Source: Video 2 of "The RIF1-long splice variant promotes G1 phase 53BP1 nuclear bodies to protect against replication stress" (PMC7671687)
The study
The authors investigate how the chromosome-maintenance protein RIF1 protects human cells against replication stress, using HCT116 cells in which both genomic copies of RIF1 carry an N-terminal degron and mClover tag (mAC-RIF1), expressed from the endogenous promoter.

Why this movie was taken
It is part of the basic description of tagged endogenous RIF1 in living cells. Unsynchronised HCT116 mAC-RIF1 cells also expressing mCherry-PCNA are filmed from late S phase to the following G1 phase; no drug treatment is mentioned. Four panels, left to right: DNA (blue), PCNA (red, a replication protein), mAC-RIF1 (green) and the merge. The caption calls the DNA dye DAPI, but the methods describe SiR-DNA for live imaging. The printed clock runs from 00:00:00 to 05:30:00 (h:min:s); about 35 distinct frames suggest roughly 10 min between images, though the interval is not stated. Scale bar 7 µm.

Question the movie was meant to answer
Where is RIF1 in the cell, and does its amount or pattern change as the cell moves through this part of the cell cycle?

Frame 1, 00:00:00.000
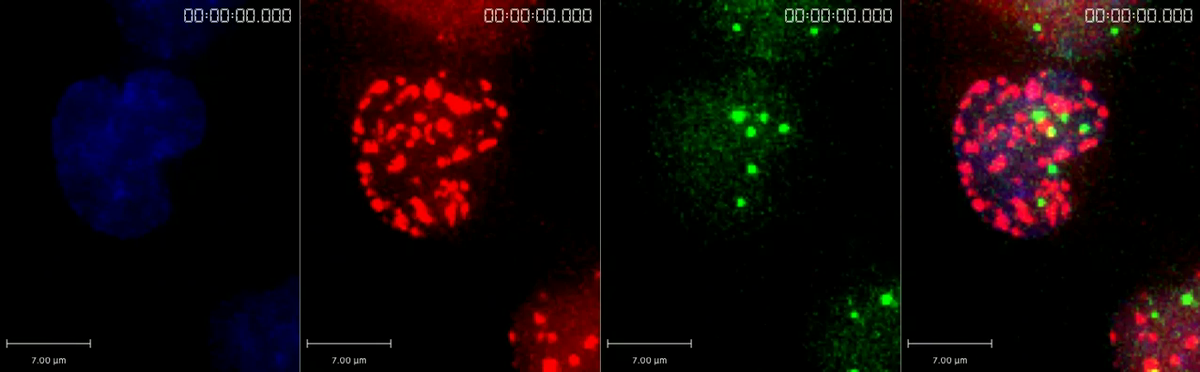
This HCT116 nucleus is finishing the duplication of its genome. PCNA, the sliding clamp that tethers polymerases to DNA, concentrates wherever many replication forks are working close together, so its pattern reports S-phase stage. Here mCherry-PCNA forms dozens of coarse foci, many along the nuclear edge and others clustered inside. In mammalian cells this pattern marks mid-to-late S phase, when heterochromatin at the lamina and around nucleoli is copied. The SiR-DNA signal agrees: the lobed nucleus is intact and its chromatin uncondensed.

RIF1 is known from other work to bring the phosphatase PP1 to chromatin, where it opposes the kinase DDK and delays origin firing. It also protects stalled forks and acts with 53BP1 at DNA breaks. Because the tag is on the endogenous protein, mClover should follow its natural abundance and location. In this cell RIF1 is spread faintly through the nucleus, with about six compact bright foci. Most lie apart from PCNA and perhaps one overlaps, so these foci are not simply replication factories. They could be sites of spontaneous damage, but nothing here identifies them.

The neighbours also carry RIF1 foci: one has fewer PCNA foci, the other largely diffuse PCNA. The test is whether RIF1's level or pattern changes through mitosis into G1.

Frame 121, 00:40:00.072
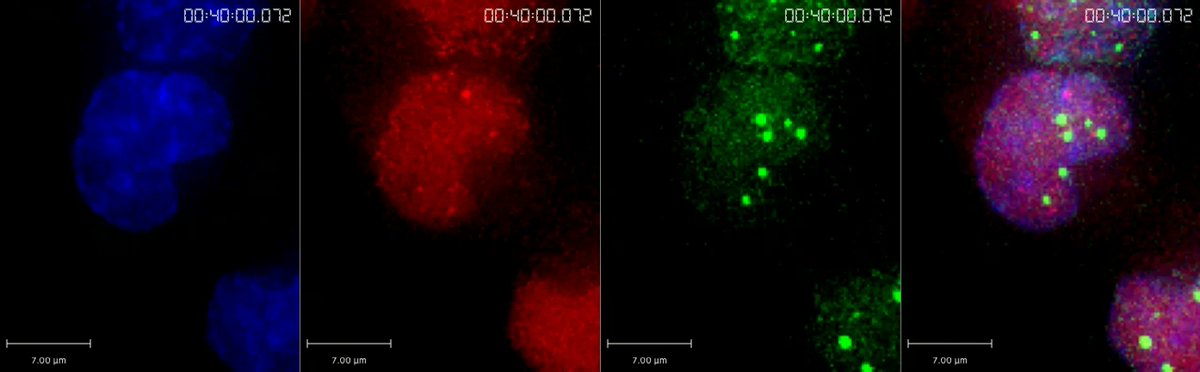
The nucleus finishes S phase and enters G2 during these 40 minutes. The PCNA foci thin out over the first 20 minutes, shrink to small, mostly peripheral remnants by 30, and are nearly gone by 40, apart from one faint spot near the nuclear cleft. Meanwhile PCNA rises throughout the nucleoplasm, so the clamps are released rather than destroyed. In other work, the ATAD5 complex unloads PCNA once forks finish and Okazaki fragments are joined. The lower neighbour makes the same transition about 10–20 minutes earlier.

RIF1 does not follow PCNA. All six of its foci persist in nearly the same arrangement, and the apparent overlap with PCNA was not maintained. The foci therefore do not need ongoing replication, and probably sit on stable chromatin or nuclear structures; unrepaired damage remains possible. The diffuse RIF1 pool shows no clear lasting change.

SiR-DNA brightens in the neighbours too, with no chromosome threads visible, so dye uptake is likelier than condensation.

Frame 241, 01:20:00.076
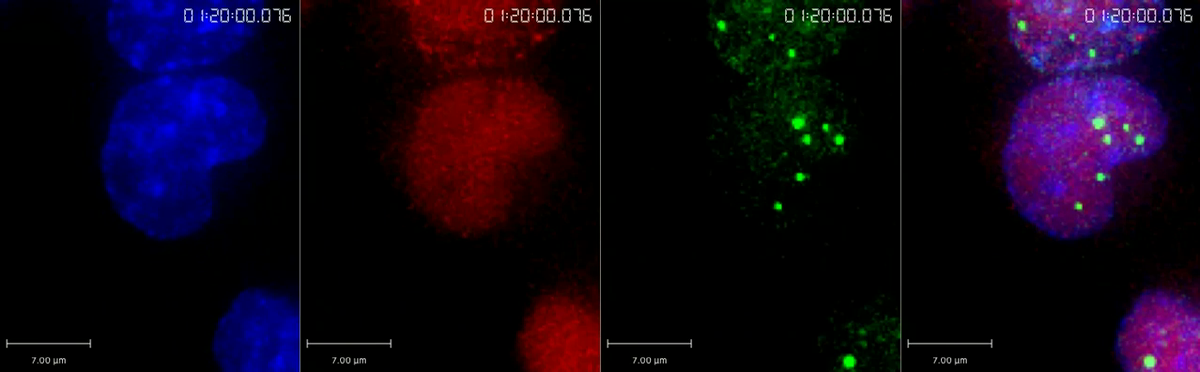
The central cell is now in G2: its last PCNA spot is gone by 50 minutes, and the clamp then stays evenly spread through the nucleoplasm. The upper neighbour still shows PCNA foci, some along its nuclear edge, so it is still replicating. That contrast supports completed replication in the central cell rather than general loss of the PCNA signal.

RIF1 keeps all six foci for at least half an hour without any visible replication factory. As the nucleus drifts about 3 µm, they travel with it almost as a rigid set, as expected if they are anchored to chromatin or another nuclear structure rather than diffusing freely. This strengthens the earlier inference without identifying the sites. The diffuse RIF1 signal dims and recovers between images, so its lower value now does not show that the protein is being lost.

SiR-DNA clumps look somewhat brighter, but the lobed outline remains and no chromosome threads have appeared. Prophase is therefore not yet evident, and G2 cells normally spend this time preparing for mitosis.

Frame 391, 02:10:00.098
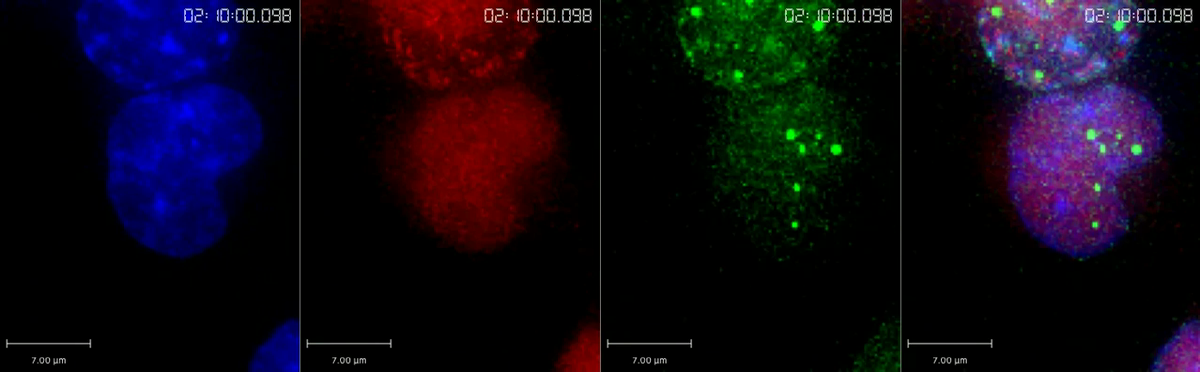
The central cell remains in G2, about 80 minutes after its last replication factory disappeared. PCNA stays evenly spread, and the SiR-DNA clumps have not resolved into chromosome threads. The slight brightening noted earlier was therefore not the start of prophase.

All six RIF1 foci persist, but they no longer move as a fully rigid set. As the nucleus lengthens and its lower lobe swings sideways, the lowest focus moves with that lobe while the upper cluster keeps roughly its own arrangement. This fits anchoring to local chromatin or another nuclear structure. Diffuse RIF1 recovers by 01:30, supporting the view that its earlier dimming was not loss of protein.

The upper neighbour is still replicating from many small PCNA foci, spread through its nucleus and along its edge. They have not grown into the large foci that the central cell showed at the start, so this cell is probably in early-to-mid S phase; in other work small dispersed foci mark early S and large ones late S (PMC4448323). It carries nearly twice the diffuse RIF1 of the G2 cell, with patches near the nuclear edge. RIF1 coats late-replicating and lamina-associated domains in mouse stem cells (PMC4724237), so it may mark regions still waiting to be copied, but focal depth or expression could also contribute.

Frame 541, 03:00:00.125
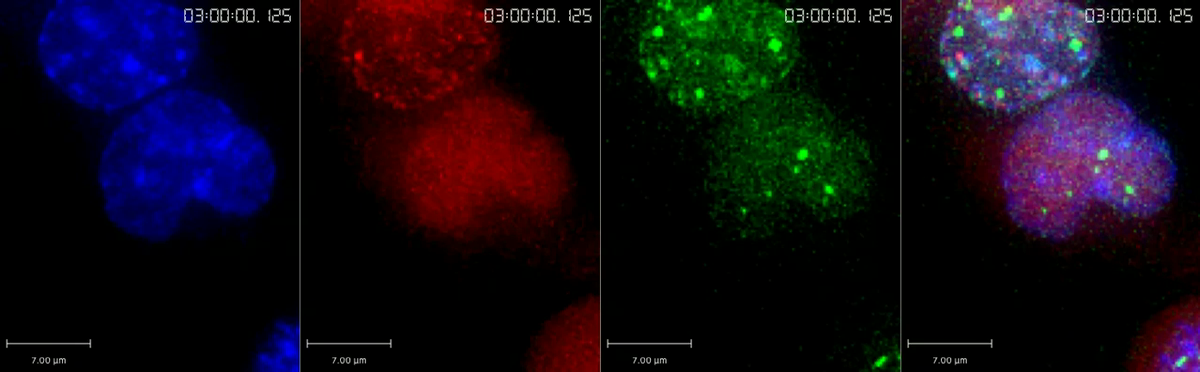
The lower neighbour, only partly in view, enters mitosis while the central cell stays in G2. Its DNA has almost left the field at 02:30, is clumpy at 02:40 and shows ragged, condensed chromosome arms at 02:50. By 02:40 its PCNA spreads well beyond the DNA, as expected once the nuclear envelope breaks down. It lost its replication foci before the central cell did, so its G2 lasted roughly two hours, and the central cell should follow soon if its timing is similar.

RIF1 redistributes in that mitotic cell: at 02:40–02:50 the diffuse nuclear signal has largely disappeared, probably diluted into the cytoplasm or released from chromatin. One focus stands among the chromosomes at 02:50 and a bright, short streak at 03:00, when a faint haze is also returning over the DNA. What the streak marks is unclear.

In the central cell the lobes swing around the cleft between 02:40 and 02:50. Its foci rearrange with them: six are still visible at 02:50 and about five at 03:00, the lower ones fainter, possibly because of focal depth.

The upper neighbour is still copying its DNA at many small PCNA foci, dispersed inside and along its edge, consistent with early-to-mid rather than late S phase. Its RIF1 is about 40% brighter over dense chromatin than elsewhere in that nucleus, supporting heterochromatin binding.

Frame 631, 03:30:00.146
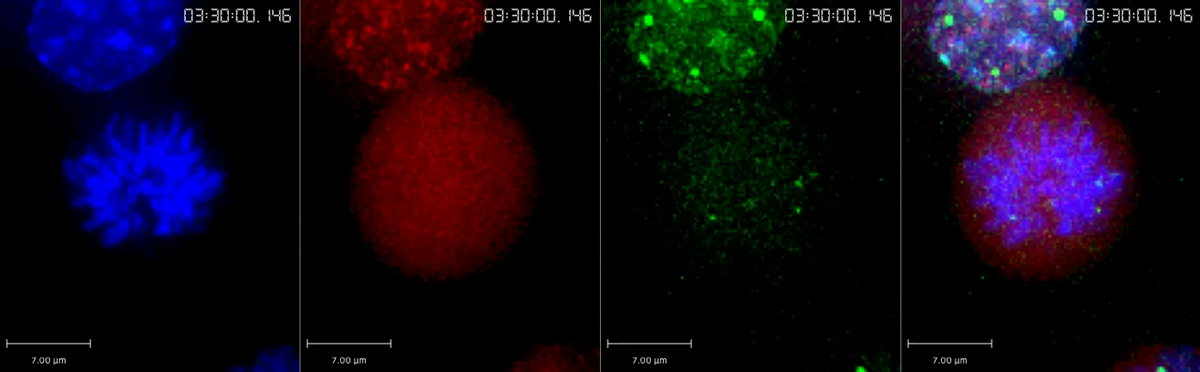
The central cell enters mitosis after about two and a half hours in G2, so its G2 outlasts the lower neighbour's by about 20–30 minutes. Its chromatin is still interphase-like at 03:10, then becomes granular and edge-lined at 03:20 (prophase). By 03:30 it has condensed into a rosette of radiating chromosome arms, typical of prometaphase. PCNA already spreads beyond the DNA at 03:20, suggesting that the nuclear barrier is failing, and then fills the rounded cell.

RIF1 changes in two steps. At 03:20 its foci become brighter and number about ten, perhaps through recruitment or compaction of bound sites, although rounding could also bring more into focus. Ten minutes later only a few small specks remain near the chromosomes, and the faint diffuse signal does not outline them. The upper neighbour's RIF1 stays bright, arguing against bleaching. RIF1 has therefore largely left chromatin, probably through CDK1-driven phosphorylation. Dilution into the cytoplasm explains some of the dimming; degradation is not excluded.

The lower neighbour is further on. RIF1 haze rises over its chromatin at 03:10, and at 03:20 two chromatin masses lie side by side, both carrying RIF1 while its cytoplasm stays dark. It is probably leaving mitosis, which suggests that the loss of RIF1 from chromosomes is brief.

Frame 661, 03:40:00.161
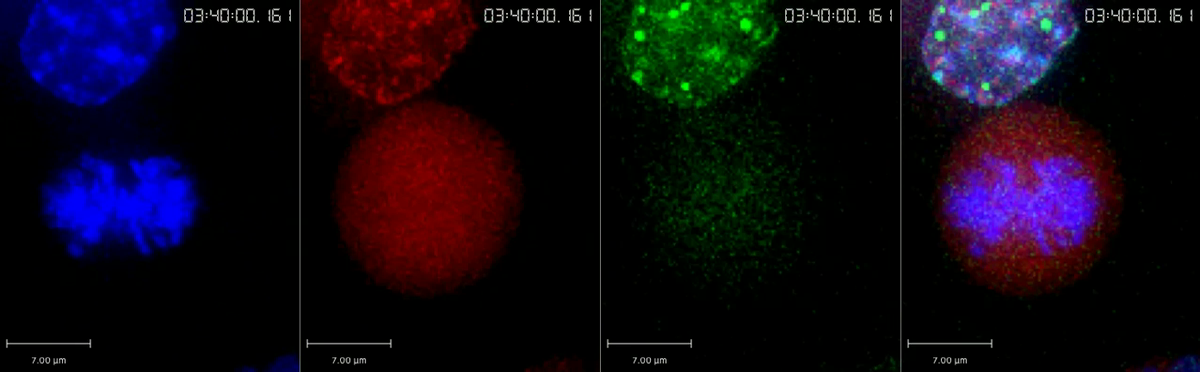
The central cell is gathering its chromosomes toward the spindle equator. The radiating rosette has flattened in ten minutes from about 11 to 8.5 µm across its short axis while keeping its width of about 13 µm. Several arms still project and the band is thick and ragged, so this is late prometaphase rather than a finished metaphase plate. The notches on its two long sides probably face the spindle poles, where microtubules and motors push and pull chromosomes into line, but the spindle is unlabelled. PCNA stays evenly spread through the rounded cell, as expected for clamps not loaded on DNA.

RIF1's last specks beside the chromosomes are no longer visible, leaving a faint haze across chromosomes and cytoplasm alike. This strengthens the case for release from chromatin, although a small bound pool could be hidden and degradation remains possible. The upper neighbour keeps bright RIF1 foci alongside peripheral PCNA, so the loss is specific to the mitotic cell.

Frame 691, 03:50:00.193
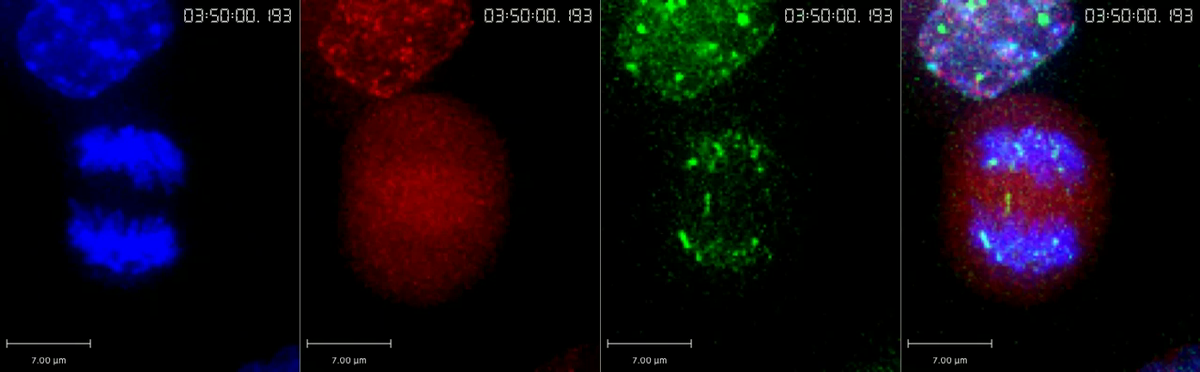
The central cell has entered anaphase: between these images sister chromatids separated into two sets about 7.5 µm apart, with trailing arms facing each other, and the cell lengthened along that axis. Any brief full metaphase alignment fell between images. PCNA stays diffuse, so no replication factories accompany this change.

RIF1 returns to the chromosomes as numerous spots and short rods on both sets. Such quick recovery suggests that much of the protein was dispersed rather than destroyed in prometaphase, since synthesis and mClover maturation would probably take longer. Falling CDK1 activity and phosphatase action probably allow rebinding.

A thin RIF1 streak, about 2 µm long, also lies between the sets, parallel to the separation axis and without visible SiR-DNA. It resembles an ultrafine anaphase bridge, a stretched DNA link that conventional dyes miss and where RIF1 helps resolution in other work. RIF1 has also been reported on midzone microtubules, and without PICH or BLM labelling this remains an inference. The lower neighbour's earlier streak may be similar.

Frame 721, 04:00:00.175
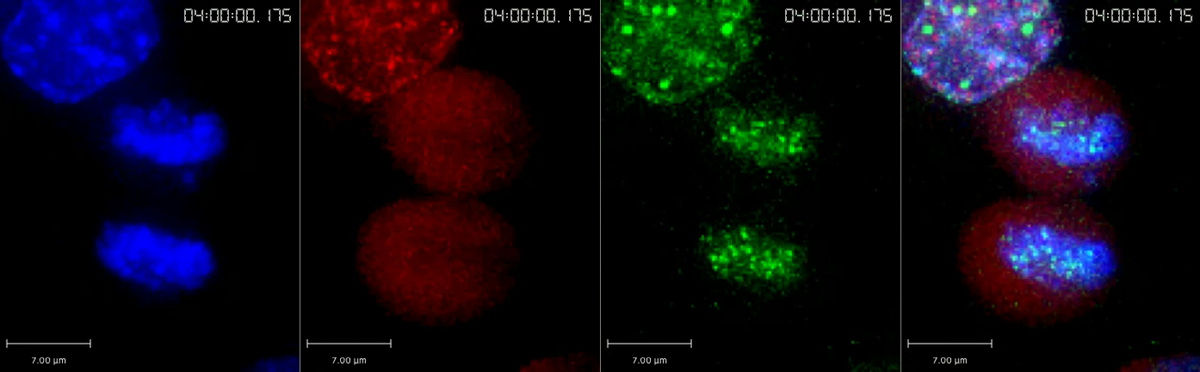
The central cell has reached telophase and is dividing in two: the chromosome sets now lie about 10 µm apart, their trailing arms have been drawn into compact masses, and PCNA fills two rounded daughters separated by a deep furrow. Actomyosin contraction normally drives that furrow, though whether the final membrane cut has occurred cannot be seen.

RIF1 now covers both chromatin masses with dense small spots over a stronger haze, extending the anaphase recovery in both daughters alike. PCNA is still spread through each cell without nuclear enrichment. RIF1's accumulation therefore reflects chromatin binding rather than nuclear import alone, and probably follows mitotic dephosphorylation.

The RIF1 streak between the sets has gone. If it was an ultrafine bridge, it was probably resolved or broken, but loss of midzone binding or a focus shift would look the same. A faint DNA speck beside the upper daughter's chromatin, facing the furrow, could be a lagging fragment or trailing arm; no obvious RIF1 focus marks it.

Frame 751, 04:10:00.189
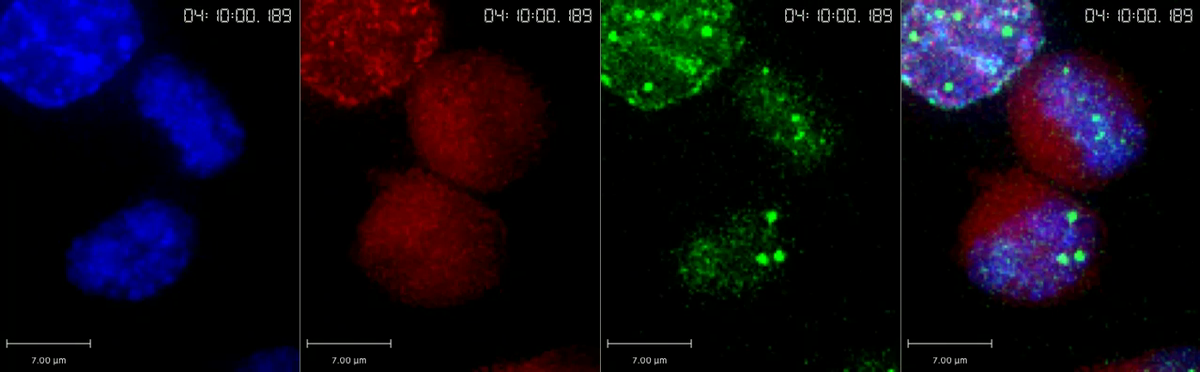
The two daughters are leaving mitosis and starting to rebuild interphase nuclei. Their chromatin is decondensing: SiR-DNA dims and becomes uneven as the compact masses widen, most clearly in the lower daughter, from about 5.5 to 7.5 µm across. PCNA is now about 20% weaker over both nuclei than in the cytoplasm around them, whereas it was even across chromatin and cytoplasm during telophase. Nuclear import has therefore not visibly resumed, although envelope reassembly normally begins around now and may already be holding the clamp out. Both nuclei have also turned since the furrow formed.

RIF1 shifts from dense spots on compact chromosomes to a finer haze that follows the spreading chromatin. A few larger foci stand out: three bright ones at one end of the lower nucleus, and about three smaller ones in the upper. These could be early 53BP1 bodies, which in other work recruit RIF1 to lesions inherited from incomplete replication, but 53BP1 is unlabelled. The daughters' difference may partly reflect focal depth, and nothing links these foci to the anaphase streak. The DNA speck is no longer separate, probably absorbed into the nucleus or out of focus.

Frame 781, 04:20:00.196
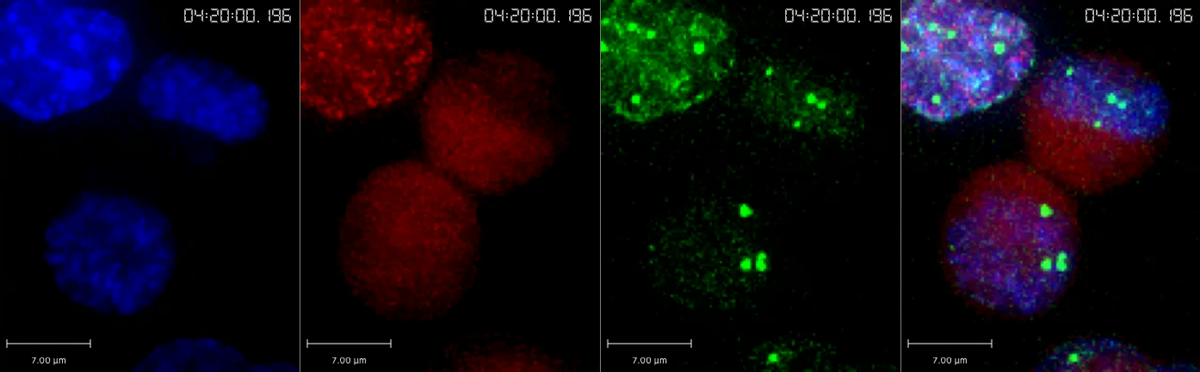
The daughters are moving further into early G1 as their chromatin loosens. The lower nucleus rounds up from an oval to about 10 µm across, and its dimmer SiR-DNA opens into a network with dark gaps, some perhaps re-forming nucleoli. The upper nucleus remains elongated and turns with its cell. PCNA stays weaker over both nuclei than in their cytoplasm, and the upper nucleus now stands out as a dark region, suggesting that the clamp has not yet been imported there, though focus could contribute. Neither nucleus has replication foci, as expected before S phase.

RIF1's diffuse haze thins, most clearly in the lower daughter, partly because bound protein spreads through a larger nucleus. Its foci persist: the three near the lower nucleus's edge keep their arrangement, one now double-lobed, while about four sharpen in the upper. Stable foci fit 53BP1 bodies but do not identify them.

A faint SiR-DNA patch beside the upper nucleus, facing its sister, may be the earlier speck. If so, it was out of focus rather than absorbed, and could become a micronucleus.

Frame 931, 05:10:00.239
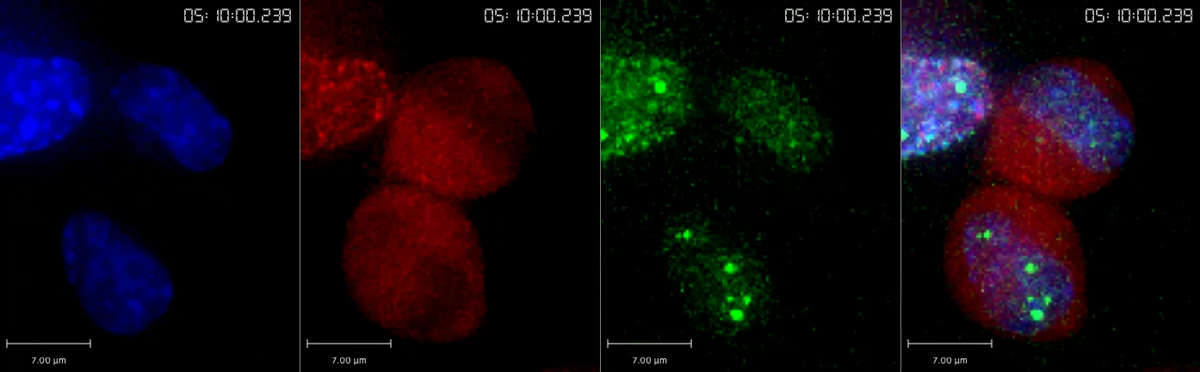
The daughters settle further into early G1, and they now differ in RIF1. The upper nucleus has several foci until 04:50, but they weaken at 05:00 and only fine speckles remain at 05:10. Its haze persists, so the structures may be dissolving, though movement out of focus is possible. The lower nucleus keeps its bright foci: a pair appears to merge at 04:30, separate spots reappear around 05:00, and a focus at the opposite end persists. This could be fusion and splitting, or overlap as the nucleus turns.

PCNA remains depleted from the upper nucleus, at roughly 60% of its cytoplasmic level, and stays patchily weaker over the lower one, with no replication foci. RIF1 is nuclear meanwhile, so chromatin binding or selective import probably sets the two apart.

The lower nucleus narrows to an oval and its RIF1 haze strengthens, so its earlier rounding and dimming were probably partly orientation. The SiR-DNA patch beside the upper nucleus is no longer distinct, but a faint fringe stays on the side facing its sister. A RIF1 speck sits at the margin of that fringe at 04:40 and 04:50. It could mark a small chromatin fragment or an out-of-focus lobe of the nucleus, and a micronucleus is not established.

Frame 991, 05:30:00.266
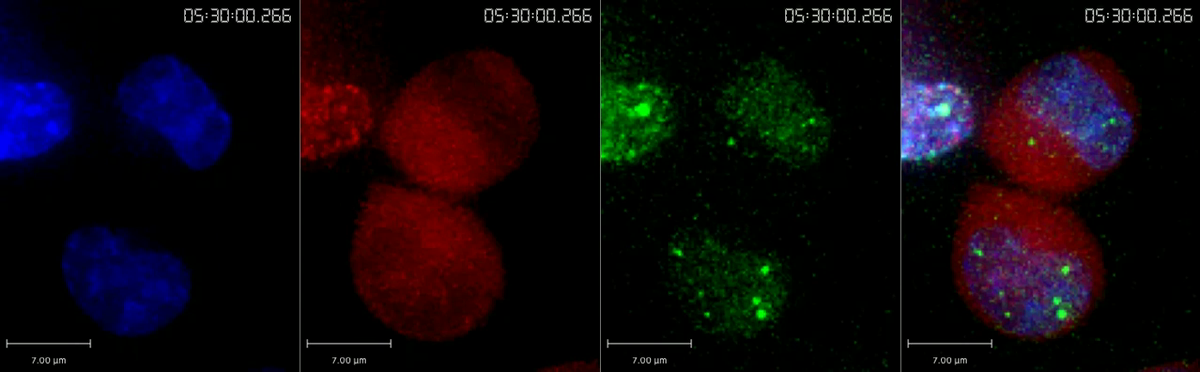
The daughters remain in early G1, about 100 minutes after anaphase, with no PCNA replication foci. The lower nucleus becomes notched and about 10 µm wide but gains only about 10% in area, so turning or reshaping explains most of the change and chromatin expansion the rest. PCNA is spread more smoothly over it than before, yet remains about a quarter weaker there than in the cytoplasm; the upper nucleus stays at roughly 60%. Neither daughter has therefore visibly re-imported the clamp, although PCNA is nuclear through interphase in other human cells (PMC5464964).

RIF1 haze remains on chromatin in both daughters. The lower one keeps four main foci, fewer and smaller than before, so these structures are durable but may be shrinking. One or two small foci reappear at the upper nucleus's edge, weakening the earlier suggestion that its foci dissolved. The RIF1 speck beside that nucleus is again bright, within the same faint SiR-DNA fringe. It could be a tiny chromatin fragment carrying RIF1 or an aggregate, but neither is established.

Overall, RIF1 disperses in prometaphase, then rebinds chromatin from anaphase onward. The upper neighbour keeps bright RIF1 and PCNA foci, so replication continues there.

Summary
The central HCT116 cell finishes replication, divides, and starts two new cell cycles. At 00:00 PCNA clamps cluster at late replication forks, many along the nuclear edge. By 00:40–00:50 these foci have dispersed, and G2 lasts about two and a half hours. About six RIF1 foci outlast the replication factories and move with local chromatin.

The chromatin reaches prophase by 03:20, when RIF1 foci briefly brighten and multiply. In prometaphase (03:30–03:40) RIF1 disperses to a faint haze, probably released by mitotic phosphorylation. At anaphase (03:50) it returns to both chromosome sets as spots and rods, probably as CDK1 activity falls. The speed of return argues against wholesale destruction.

By 04:00 RIF1 covers both telophase chromatin masses while PCNA stays spread through each cell. From 04:10 to 05:30 chromatin loosens in early G1. RIF1 forms a nuclear haze with durable foci, clearest in the lower daughter, while PCNA stays weaker in both nuclei than in their cytoplasm and forms no replication foci.

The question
RIF1 is nuclear in S, G2 and early G1, as a diffuse chromatin-associated haze plus a few bright foci, mostly apart from PCNA factories (00:00, 02:10, 05:30). Its pattern clearly changes: it disperses in prometaphase (03:30–03:40), then rebinds chromatin from anaphase through telophase (03:50–04:00), and early G1 nuclei carry haze and foci (04:10–05:30). The partly visible lower neighbour shows a similar loss and return (02:40–03:20). The upper neighbour's persistent RIF1 argues against bleaching; with many small PCNA foci it is probably in early-to-mid S phase, and its RIF1 haze is nearly twice that of the G2 cell.

The movie answers location clearly, for one complete division and part of a second. It answers amount only partly. Summed over the cell, the displayed RIF1 falls to about half its G2 value in prometaphase and is back near it by 04:00, so much of the protein was probably dispersed. Bright foci are saturated, very dilute protein may fall below the black level, and focus shifts, so limited degradation is not excluded. It also stops early in G1.

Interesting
1. At 03:50 a RIF1 streak about 2 µm long, without matching SiR-DNA, lay between the separating chromosomes and was gone by 04:00. It could coat an ultrafine anaphase bridge or midzone microtubules. In other work RIF1 joins such bridges through PICH, once CDK1 activity falls (PMC8565832), which fits the timing. Confidence in a bridge is moderate to low, from one image. Test with PICH and tubulin labels, faster z-stacks, and mild replication stress.

2. RIF1 foci persisted through G2, vanished in prometaphase, and reappeared in early G1, lasting over an hour in the lower daughter. The G1 foci may be 53BP1 bodies shielding inherited lesions; whether they mark the same sites as the G2 foci is unknown. Persistence is fairly certain, identity is not. Test by co-imaging 53BP1, tracking a labelled locus, and depleting 53BP1.

3. RIF1 was on daughter chromatin while PCNA stayed low in both nuclei to 05:30, at about 60% of the cytoplasmic level in the upper and three quarters in the lower. RIF1 may bind before the envelope closes, whereas PCNA awaits import or is held in the cytoplasm. The difference is fairly certain, the mechanism is not. Test with an import reporter, an envelope marker and z-stacks.

